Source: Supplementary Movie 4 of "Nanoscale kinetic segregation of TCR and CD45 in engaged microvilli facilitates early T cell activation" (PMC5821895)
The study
The authors use live-cell single-molecule localization microscopy to follow where the T cell receptor (TCR) and the bulky membrane phosphatase CD45 lie relative to each other as T cells first touch activating or non-activating surfaces.

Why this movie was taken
It is the non-stimulating condition, a live Jurkat E6.1 T cell spreading on a coverslip coated with anti-CD45 antibody; a companion movie uses stimulating anti-CD3. The view is zoomed on one small, newly forming contact region. Each dot is a localized molecule: green, TCRζ-Dronpa (PALM); red, CD45 labelled with antibodies carrying Alexa647 (dSTORM). Imaging is in TIRF, so only membrane close to the glass is seen. Live-cell frames generally pool about 2 to 2.5 s of acquisition, but the movie legend mentions 10 s accumulation, so the exact interval is unclear; no clock is printed. For some data, bleached Dronpa positions were retained by filtering; whether that applies here is unclear. Scale bar 0.5 µm.

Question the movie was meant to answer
How are TCR and CD45 molecules arranged relative to each other in a new contact on a non-stimulating surface, and does this arrangement change over time?

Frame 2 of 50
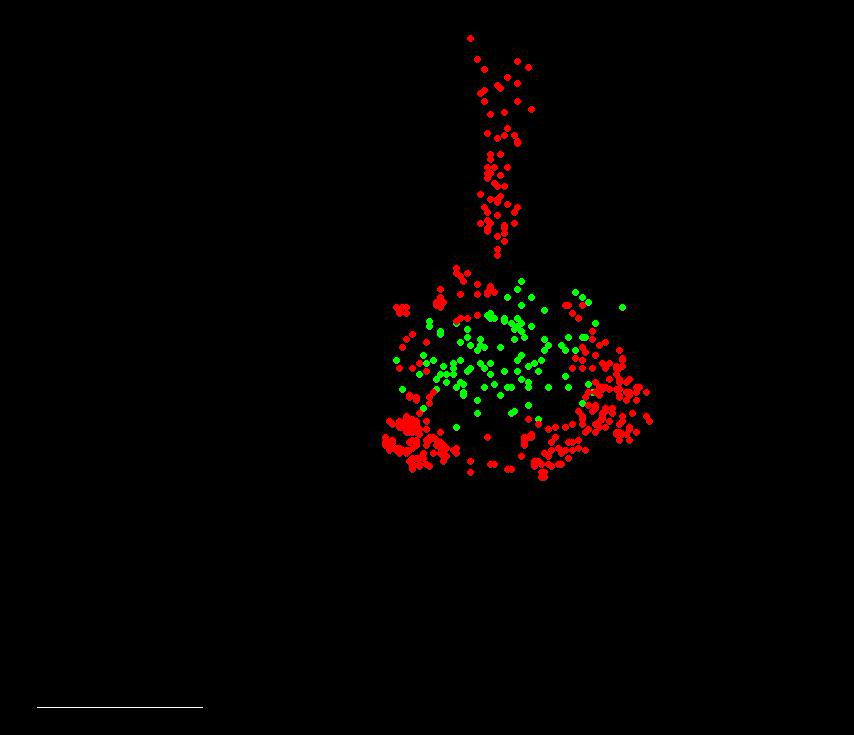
A Jurkat T cell is making a submicrometre contact with the glass. Its TCR carries ζ chains whose ITAM motifs are phosphorylated by the kinase Lck. CD45 strips those phosphates, but also keeps Lck activatable by removing its inhibitory phosphate. The local balance of TCR and CD45 therefore helps set whether signalling starts. In the kinetic segregation model, tight TCR-ligand contacts squeeze out CD45 because its ectodomain is tall. Here the coat binds CD45 and offers the TCR no ligand, so the experiment probes how the two are arranged without TCR engagement.

In the sparse opening frame the two proteins intermix: about four-fifths of TCRζ localizations lie within 50 nm of CD45. By frame 2 they have begun to sort. TCRζ forms a loose central patch 0.5–0.6 µm across, and CD45 an uneven, incomplete ring that abuts it and mixes at the border, with no clear empty zone between. A CD45-only strip, roughly 0.15 µm wide, extends outward, probably a thin protrusion or fold. The companion whole-cell movie contains this contact and shows a similar CD45-only strip here just before TCRζ appears.

This pattern probably reflects membrane shape or prior organization, perhaps a microvillus tip, since T cells can deplete CD45 from tips before contact [PMC8222282], or CD45 capture at the rim. CD45 was labelled before the cells settled, so poor antibody access is unlikely, but unlabelled CD45 would go unseen. The whole-cell movie draws the TCRζ patch without CD45 around it here, so the early ring is uncertain.

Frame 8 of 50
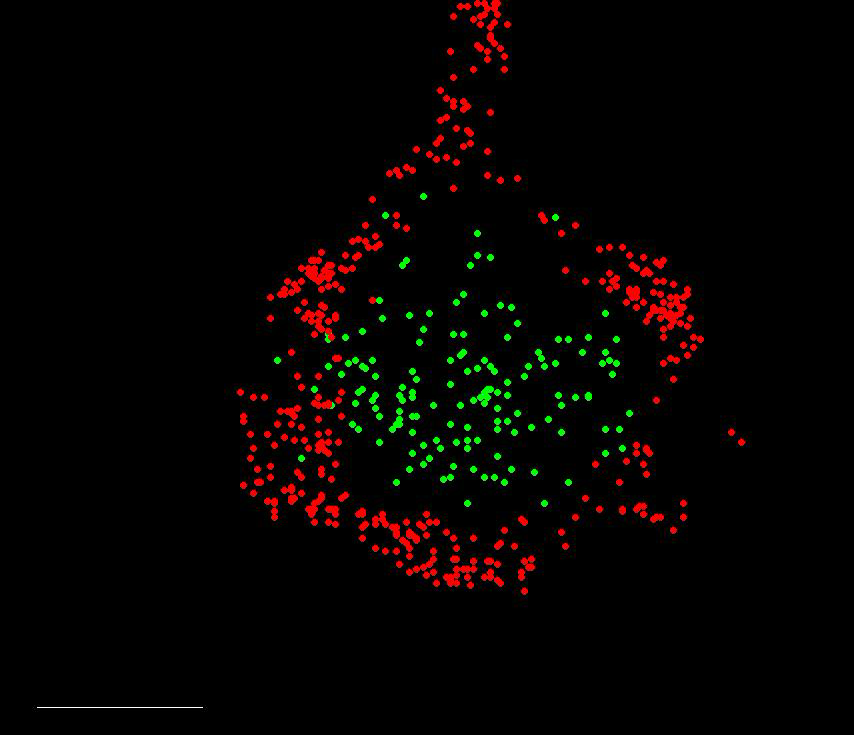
The T cell is enlarging its contact, and CD45 stays at the outward-moving rim while TCRζ spreads through the interior. The contact grows from about 0.8 to 1.4 µm across in six frames, probably driven by actin at the edge and adhesion to the coat. TCRζ localizations rise about 1.6-fold over roughly three times the area, so the receptors thin out instead of concentrating, as expected without a ligand to trap them.

The two proteins separate as the contact grows. TCRζ lying within 50 nm of CD45 falls from about half at frame 3 to under a tenth by frames 7–8, and a zone nearly empty of both, about 0.1 µm wide, opens between them. Sites once occupied by the CD45 rim now hold TCRζ. This weakens my suggestion that the coat simply pins CD45 where it first lands; CD45 probably relocates with the edge, although bleaching inside could contribute. The whole-cell movie shows no CD45 around this patch through frame 5 but does show it flanking the contact by frames 7–8, so only the later rim is secure. The CD45 strip persists with breaks, and its base now widens into the contact, supporting a membrane protrusion or fold.

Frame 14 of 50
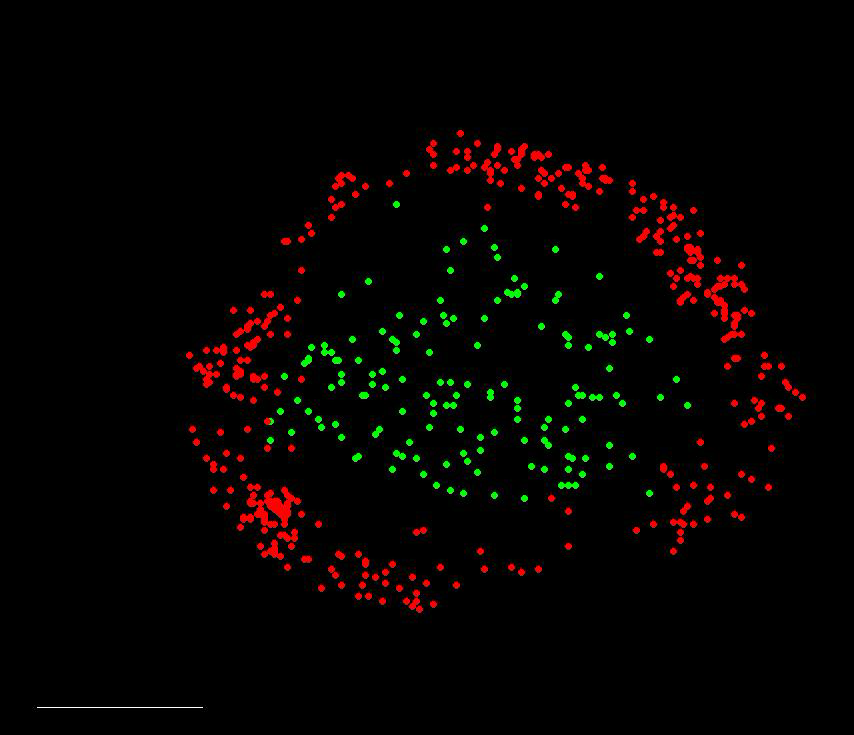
The T cell is turning its irregular contact into a broader, rounded footprint, and the CD45 rim moves outward with it. The contact widens from about 1.4 to 1.85 µm and its area grows by about half, with the clearest change of outline between frames 10 and 11. There the strip's base broadens and merges into the contact, and a curved CD45 edge forms across it. The outer strip thins to a few isolated localizations, gone from this view by frame 14. The whole-cell movie still shows dense CD45 further out along the same line, so the stretch beside the contact has probably lifted or drawn back rather than lost its label.

TCRζ localizations stay similar in number but spread across the interior without lasting clusters. The zone nearly empty of both proteins widens from about 0.1 to 0.2 µm around most of the border. Segregation thus sharpens during growth without TCR ligand, even though the coat could bind CD45 throughout, favouring a mechanism tied to contact formation or membrane shape. Dense CD45 patches shift around the rim between frames, through movement or blinking. Preferential bleaching in the older, longer-illuminated centre could still exaggerate the CD45 depletion.

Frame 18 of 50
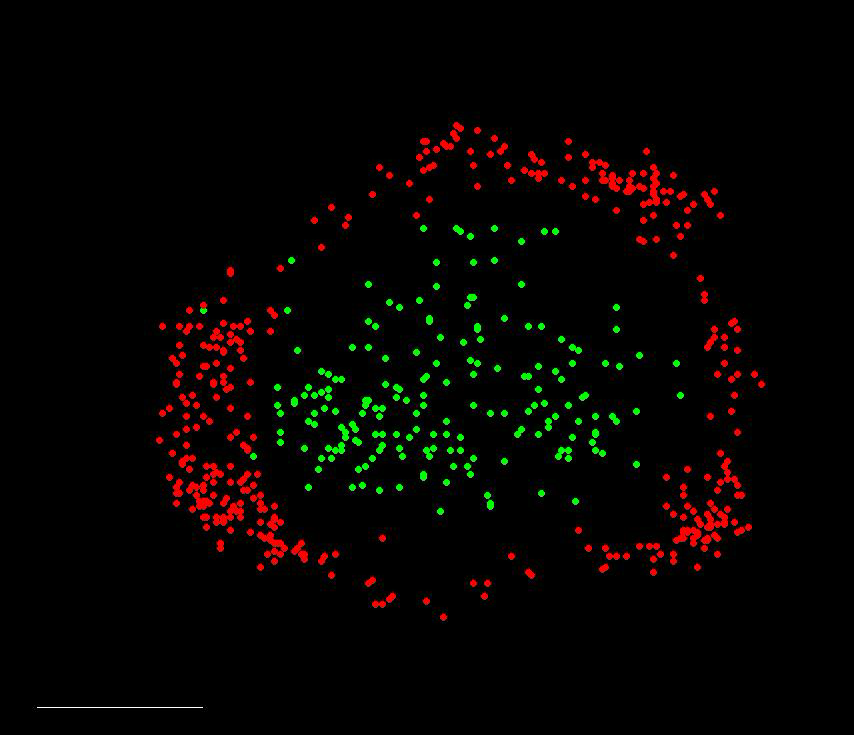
The T cell has slowed the expansion of this contact, and the CD45 ring does not collapse inward. The footprint stays about 1.7–1.85 µm wide while its edge keeps reshaping, so the actin push has probably come close to balance with membrane tension. The nearly empty zone between the proteins also holds at about 0.2 µm. In other cells, mobile membrane proteins can diffuse across such a distance in seconds, so a CD45-poor centre suggests a continuing restraint: capture by the coat at the rim, or exclusion from the interior. The rim has now been in the TIRF field for longer yet still gives many CD45 localizations, which weakens the bleaching explanation, although fresh CD45 could enter from outside.

Along one flank, CD45 goes from sparse at frame 15 to a continuous band about 0.25 µm wide by frame 18, perhaps as more sloping membrane settles onto the glass. From frame 16 TCRζ becomes denser just inside that flank, reaching about twice its mean density while staying mostly separate from CD45. The group holds roughly the same place for three frames, so it is steadier than earlier ones, but it remains loose and is not evidence of ligand trapping.

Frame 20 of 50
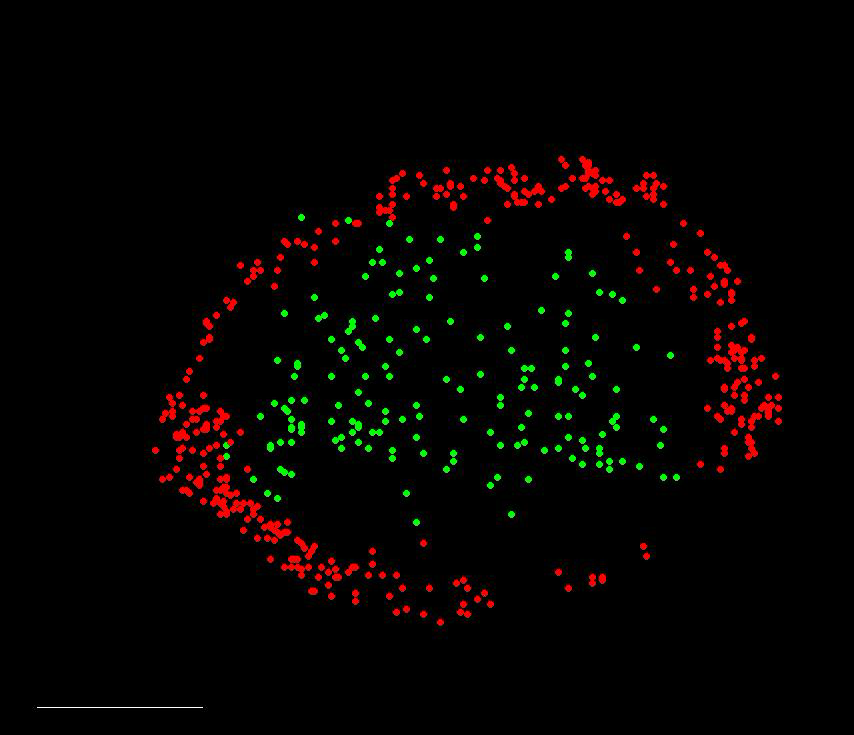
The T cell keeps CD45 out of the contact interior even as the ring itself keeps rearranging, so segregation here looks like a maintained state rather than a frozen pattern. The footprint stays about 1.8–1.9 µm wide while its outline shifts. The broad CD45 band on one flank shortens, leaving dense CD45 at one end and only a thin line of molecules along the rest. A patch at the opposite corner thins out as the adjacent side fills in. The edge is probably rolling onto and off the glass while CD45 moves along it; blinking may add to this patchiness but would not by itself empty the centre so consistently. Such turnover makes firm, lasting capture by the coat less likely.

The TCRζ group beside that flank loosens by frame 19, and by frame 20 receptors are scattered across the interior, some reaching or mixing with the CD45 border. Their density is still highest near the same flank, though only modestly. This loosening fits receptors with no ligand to hold them, while the lingering bias hints at a favoured patch of membrane.

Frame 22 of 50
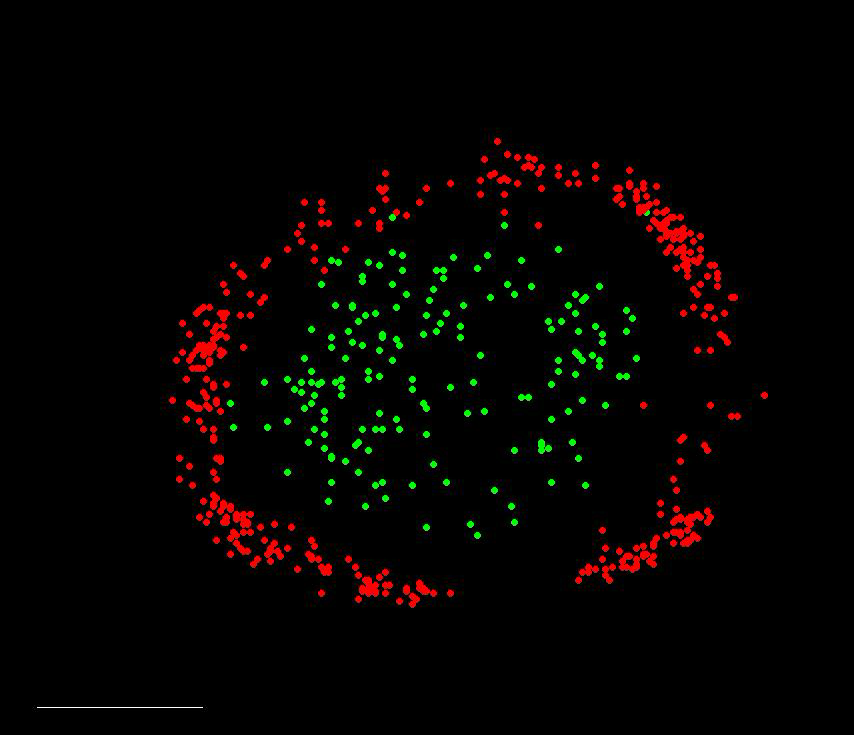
The T cell keeps TCRζ and CD45 apart while the contact edge continues to remodel, with no clear net growth. At frame 21, one side of the rim loses almost all its CD45 over roughly 0.9 µm, and TCRζ also becomes sparse just inside it. By frame 22 both proteins are back there, CD45 as a ragged line. Losing and regaining both together suggests that this membrane briefly lifted beyond TIRF range and settled again, although uneven sampling cannot be excluded. On the opposite side, a thin stretch of CD45 becomes a gap of about 0.4 µm, yet CD45 does not appear in the interior.

TCRζ gathers again at frame 21 beside the flank it favoured at frames 16–18, then spreads out by frame 22, with a looser group near the other flank. Returning to the same place suggests a weakly favoured membrane region, although repeated Dronpa blinking or retained positions could also mark one spot. A narrow zone containing few molecules of either protein still separates them around much of the border, which favours segregation set by membrane shape or local exclusion rather than by direct contact between the two populations.

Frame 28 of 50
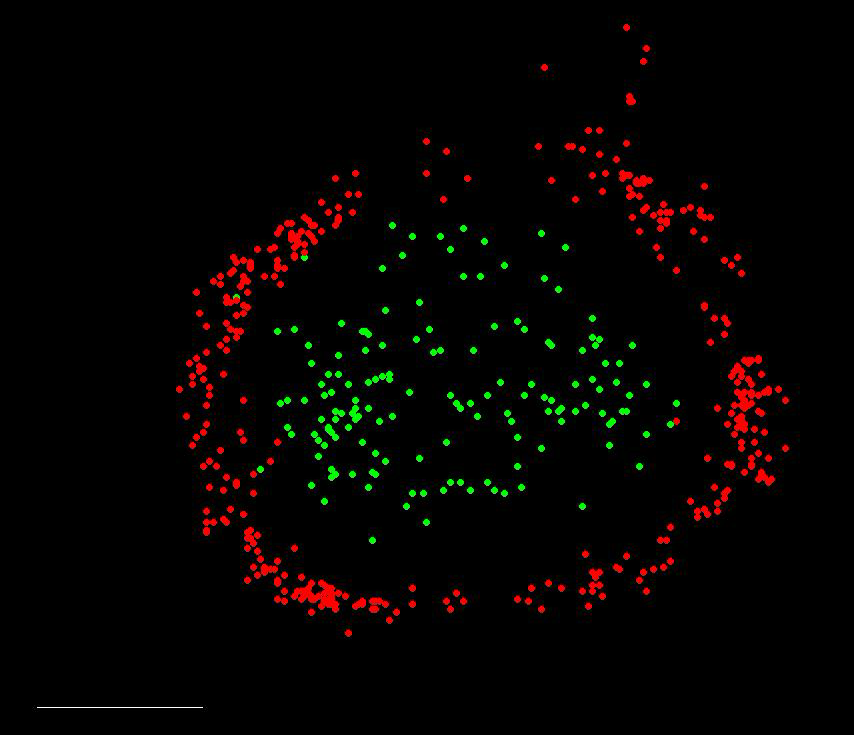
The T cell is holding TCRζ and CD45 apart with little net growth (the contact stays about 1.8 µm wide), even though the CD45 ring repeatedly opens and closes. The gap from frame 22 fills by frame 23. On an adjoining flank, gaps of roughly 0.3–0.4 µm appear at frames 24 and 26 and refill each time, ending in a dense patch. CD45 does not flood the interior around these gaps, so the ring is probably not a fence; the inner membrane itself may exclude CD45, or the rim retain it. Membrane lifting or uneven blinking could produce the gaps.

TCRζ mixes with CD45 only locally, and its denser group near one flank persists, tightest at frame 27 and looser by 28. It lies close to where it was at frames 16–22. It may be a mobile nanocluster, a closely apposed membrane patch or repeated Dronpa blinking, so it does not show ligand trapping.

A few CD45 molecules appear beyond one corner at frames 26 and 28, where the rim also bulges. They lie along the line of the original CD45 strip, which the whole-cell movie shows still extending outward beyond this view. They are therefore probably that same protrusion or fold settling back within TIRF range, rather than a new one.

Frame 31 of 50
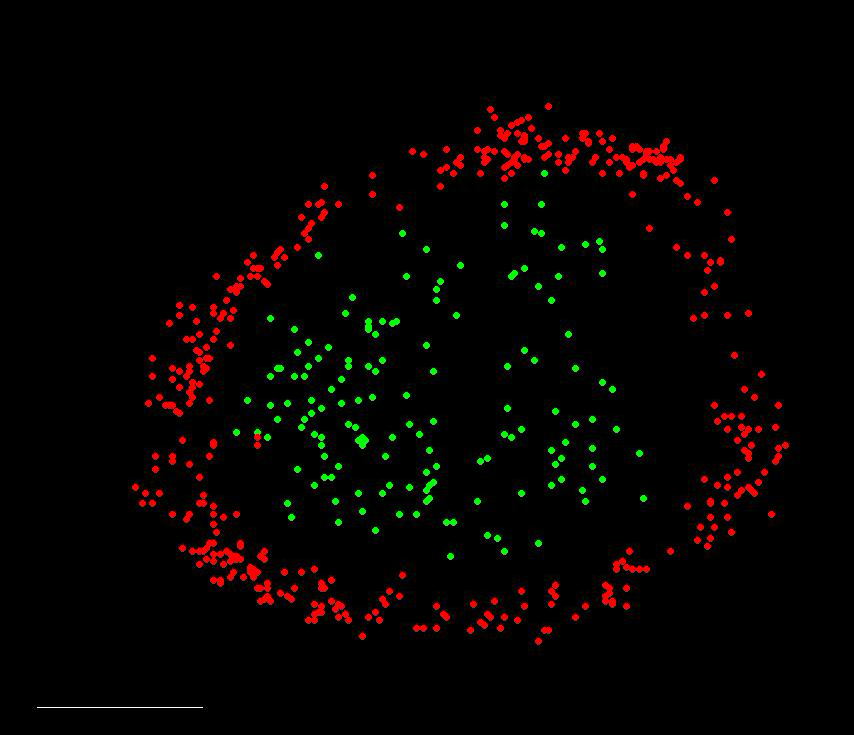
The T cell is slowly enlarging its contact while keeping CD45 out of the interior. One flank advances by roughly 0.1 µm at frame 29 and largely holds its new position, bringing the width to about 1.95 µm. The contact also lengthens across that axis, so its area is nearly a tenth larger than around frame 28. Edge pushing, probably actin-driven, is therefore still outpacing retraction slightly. The CD45 molecules beyond the corner leave this view at frame 29, although the whole-cell movie still shows a sparse CD45 trail there, so the old strip is probably thinning rather than a new fold collapsing.

CD45 forms a dense band along the opposite flank at frame 29. At frame 30 much of that flank is nearly empty of CD45, with TCRζ far inside it, and by frame 31 the densest stretch lies on the adjacent edge. This could be CD45 moving along the rim, or successive edge segments settling within TIRF range.

The one-sided TCRζ group persists but loosens and broadens, with a receptor-poor zone beside it, favouring a shifting membrane domain over a compact cluster. One tight spot within it at frame 31 may be repeated Dronpa blinking.

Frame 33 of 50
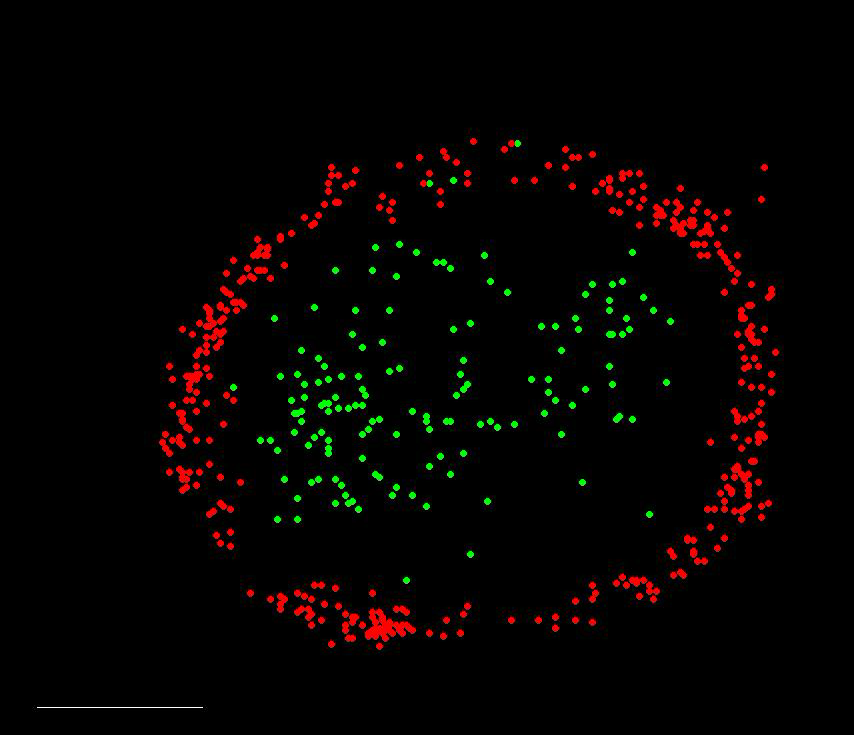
The T cell is reshaping this contact while keeping CD45 at the border, with opposite edges doing different things. The left flank withdraws by about 0.1 µm, undoing the recent gain, so the contact returns to about 1.85 µm wide. Meanwhile CD45 fills the sparse upper-right shoulder by frame 32 and stays there. Local membrane peeling and settling, with actin and tension in balance, would probably explain this. The dense CD45 along the top thins as the shoulder fills, which could be molecules sliding along the rim, but fresh membrane entering the TIRF range would look similar. The left flank's CD45, patchy at frame 32, is a continuous band again at frame 33.

TCRζ remains in a left-sided group, joined by a smaller, looser one on the right, leaving the lower interior almost empty of both proteins. That region shows that losing TCRζ does not let CD45 in, so receptors themselves are probably not what excludes it. The tight TCRζ spot from frame 31 is gone, consistent with blinking. A few receptors mix with CD45 at the top.

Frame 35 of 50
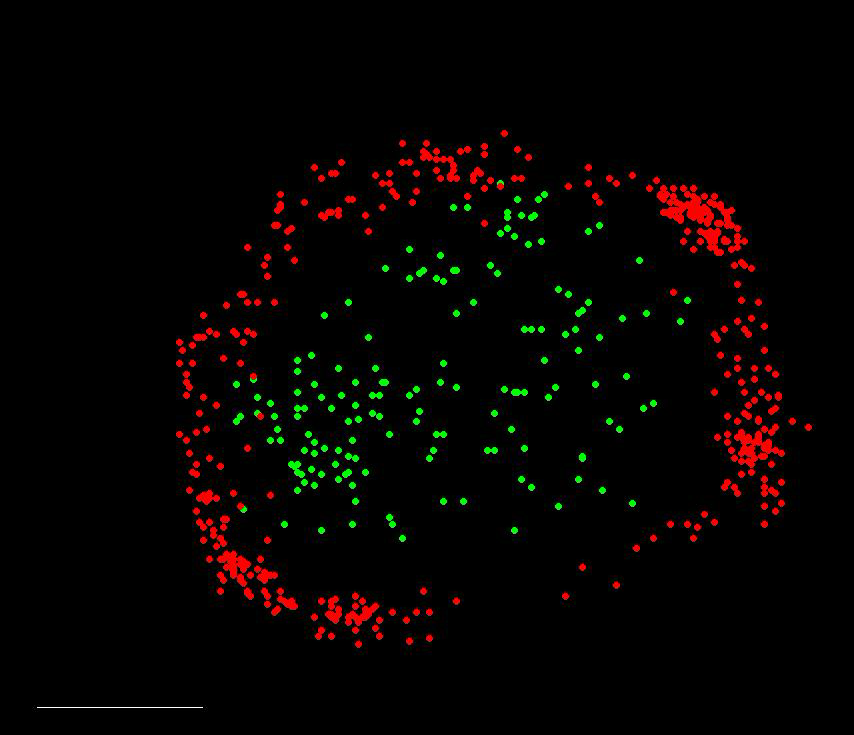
The T cell is gathering CD45 into fewer, denser patches along the rim, while contact width stays near 1.85 µm. The upper-right shoulder patch, present since frame 32, is much tighter by frame 35. Dense CD45 also appears low on the right flank and at the lower-left corner, where a gap had closed at frame 34. Meanwhile the left band thins and the bottom opens by about 0.35 µm. CD45 may be sliding into edge segments that are settled or folded near the glass, perhaps retained there by the coat; repeated Alexa647 blinking could exaggerate the density.

The edge retracts slightly at the lower right and indents at the upper left from frame 34, so probably only parts of the membrane are peeling.

Where the left band loosens, a few CD45 molecules reach TCRζ, showing that the border is locally permeable. The left receptor group persists, whereas the right one disperses and a small group appears beside the top CD45 border, consistent with mobile, unliganded receptors or uneven sampling.

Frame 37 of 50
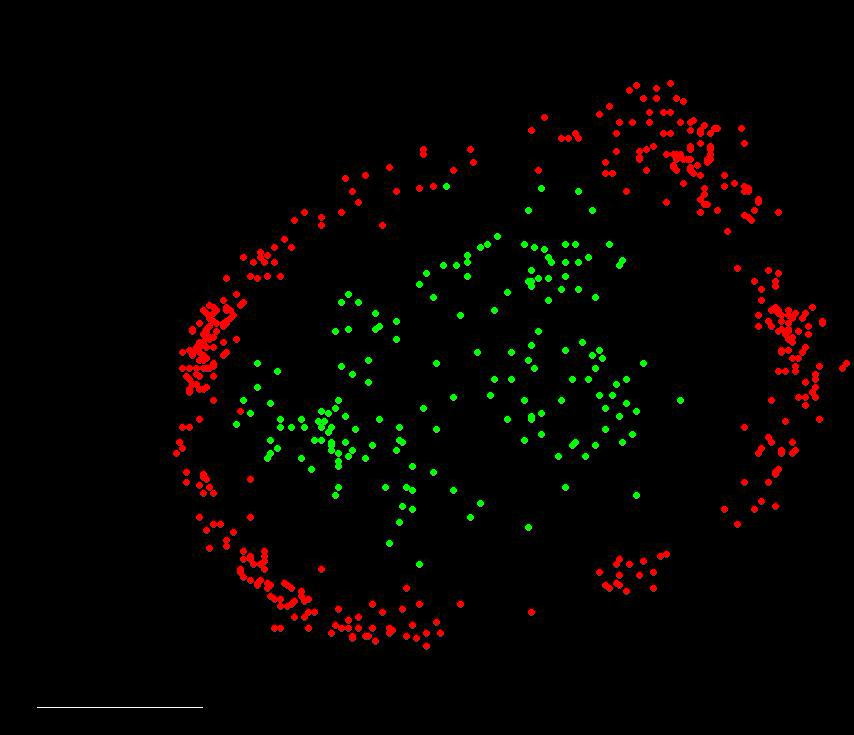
The T cell is pushing one part of its contact outward again, and CD45 occupies the new edge while TCRζ does not follow at once. CD45 first appears beyond the right flank at frame 36; by frame 37 that flank has advanced and the upper-right shoulder has moved out by up to about 0.25 µm, bringing the width to about 1.95 µm. The tight shoulder patch has loosened into a broader one at the new edge. That favours mobile CD45 carried with, or entering on, freshly settling membrane over firm capture by the coat. Actin protrusion probably drives the advance, while the upper-left edge recedes, so growth is lopsided.

Behind the advancing flank, the zone almost empty of both proteins widens from roughly 0.2 to 0.4 µm. Since CD45 does not fill it, receptors are again unlikely to be what excludes CD45, although sparse sampling could enlarge the gap, and the receptor front also wanders without any advance.

TCRζ spreads at frame 36, then regroups loosely on both sides by frame 37, consistent with unliganded, shifting receptors or blinking. The bottom CD45 gap closes and reopens without CD45 entering the interior.

